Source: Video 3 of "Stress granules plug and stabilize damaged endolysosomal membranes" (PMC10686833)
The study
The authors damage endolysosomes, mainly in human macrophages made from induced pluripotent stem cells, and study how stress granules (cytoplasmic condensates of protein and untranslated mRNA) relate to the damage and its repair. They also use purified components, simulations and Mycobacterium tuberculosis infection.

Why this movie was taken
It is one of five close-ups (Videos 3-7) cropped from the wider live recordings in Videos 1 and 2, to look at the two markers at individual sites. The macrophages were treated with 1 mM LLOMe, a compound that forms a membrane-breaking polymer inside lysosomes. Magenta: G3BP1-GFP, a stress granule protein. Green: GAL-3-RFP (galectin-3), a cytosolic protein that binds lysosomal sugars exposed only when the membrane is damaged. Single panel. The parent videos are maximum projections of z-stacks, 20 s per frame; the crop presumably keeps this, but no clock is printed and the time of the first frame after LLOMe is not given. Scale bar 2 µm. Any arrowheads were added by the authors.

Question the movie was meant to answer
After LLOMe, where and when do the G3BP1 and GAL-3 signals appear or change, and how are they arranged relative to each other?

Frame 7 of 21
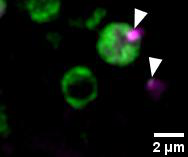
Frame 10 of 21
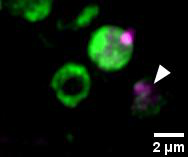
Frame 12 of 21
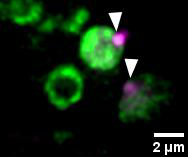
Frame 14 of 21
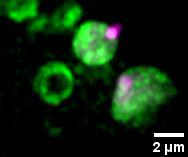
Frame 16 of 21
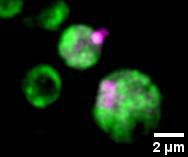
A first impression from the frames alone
Galectin-3 fills the large endolysosome as a slow ragged front that starts beside the G3BP1 focus. In the frames, galectin-3 begins as a speck at the G3BP1 focus, spreads away from it with a ragged leading edge, leaves a far-side notch in frame 16 and closes that notch by frame 18. Crossing an almost 5 µm compartment takes roughly 200 s if frames are 20 s apart. A free cytosolic protein would cross this distance much faster, so entry is probably limited by a small breach, by capture on abundant glycans, or by a gel-like lumen. The starting point suggests that the main breach lies at or near the condensate. A condensate at the entry site that does not stop entry would be a leaky or incomplete plug. The front could instead be membrane damage spreading around the surface.

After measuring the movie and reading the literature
Galectin-3 creeps across a lysosome from one side
In one large damaged compartment the damage sensor galectin-3 appears first near a stress-granule protein spot and takes about three minutes to reach the far side; what moves, and whether the spot matters, is not tested.

What cannot be tested comes first. Telling lumenal filling from damage spreading along membrane needs a membrane marker or the unprojected stack; neither is available. Whether fronts start at G3BP1 more often than chance needs a population count, and mine failed.

What is seen is real. In 1 large vesicle, galectin-3, which binds sugars exposed by damage, does not appear all round. The clip maps frame for frame onto Video 2, so frames are 20 s apart. After alignment on a neighbouring vesicle, the labelled share of the 4.7 µm disc rises from 4% at frame 8 to 99% at frame 17. The rim beside the G3BP1 focus lights up about 180 s before the opposite rim at a fixed threshold, or about 80 s at half of final brightness. Onset follows distance (rho 0.82), not final brightness (0.15).

Several measurements go against the reader's stronger statements. The opening speck is barely above crosstalk. The best-fitting origin is 0.9 µm inward of the focus, and diffuse G3BP1 spreads with slightly better focus-centred geometry. The ring vesicle in the same clip goes from bar to arc to ring in 40 s without a detectable G3BP1 focus. By eye, 3 of 5 patch-first vesicles in Video 1 also lack one at the start. So a focal start does not require a visible condensate.

Growth from one side appears in 4 of 5 other movies, representing 2 cells. Speed varies: 1 of 3 vesicles in this clip is slow, Video 4 takes 60-80 s, and Video 8 seconds.

For mechanism, the dark-centred ring and the bright advancing rim of Video 4 favour progressive exposure of sugars outward from a first breach, about 50%. Against it, the final large disc has no bright rim, and Video 8's single section shows galectin-3 inside the outline, so slow lumenal entry keeps about 30%. Movement into view is less likely: in Video 1 dark holes precede the label, although this could not be checked in the main clip. The leaky-plug idea is untested.

The source paper shows growth from a patch in Fig. 1a and draws it in Fig. 1i, without measuring a front. Local galectin domains beside a damage source and dependence on rupture size are published. The new part is the measured front in one vesicle: a modest addition.

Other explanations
1) Slow lumenal entry through a small breach with capture on glycans or a gel-like lumen (reader's first reading), about 30%. For: Video 8 interior network, flat final profile, G3BP1 over the disc, Fig. 1i cartoon showing an inward GAL-3 lump. Against: dark-centred ring, Video 4 rim. 2) Rotation or movement into the imaged depth, about 8%. For: stack depth not stated; the ring's dark centre suggests the caps are out of range (inference). Against: stable focus position; ragged edge with a notch rather than a smooth cap; in Video 1 dark holes precede GAL-3 in rows 8 and 21, though this was not visible in the main clip, whose background is clipped to black. 3) Merging of neighbouring damaged vesicles, about 5%; not resolved at 20 s. 4) Display threshold artefact, about 3%: half-final onset still follows distance. 5) Colour bleed-through: excluded for the front (ring GAL-3 strong with G3BP1 at 14-25) but not fully for the opening speck. The 'leaky plug' idea is untested: no pore or entry route is seen.

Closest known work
Nearest: PMC10686833 (source, opened in part): same recordings; shows and draws local start and growth, but no measured front. PMC12217163 (passages opened): galectin-9 and CHMP2A on membrane domains beside a tethered lipid nanoparticle. Same: galectin marks a local damage domain. Differs: fixed cells, no moving front, no G3BP1. PMC7416114 (passages opened): Salmonella vacuoles with ruptures up to 200 nm do not recruit galectin-8; it arrives abruptly at large ruptures. Same: access depends on rupture size. Differs: abrupt, bacterial vacuole. PMC12871838 (passages opened): LLOMe amyloid ruptures lysosomes; GAL-3 counted over time, no front in what I read. Searches 30, 31, 33-35 showed no title or abstract reporting a galectin front across one lysosome. Left as new: the measured travel time and origin of the front, in 1 vesicle.

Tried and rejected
Rejected: bleed-through for the front; threshold artefact; in-plane drift; splice in Video 8 (step at frames 66-67 is large, 16.8 against median 8.6, but background correlation is 0.90 against 0.91). Claims narrowed by results: origin exactly at the focus (about 0.9 µm off); always at G3BP1 (ring vesicle; 3 of 5 patch-first Video 1 vesicles); always slow. Failed: a population count of origins; tracking picked up scale-bar text and lost small vesicles, so those counts are by eye. Not run: a chance test of front origins against G3BP1 across vesicles.

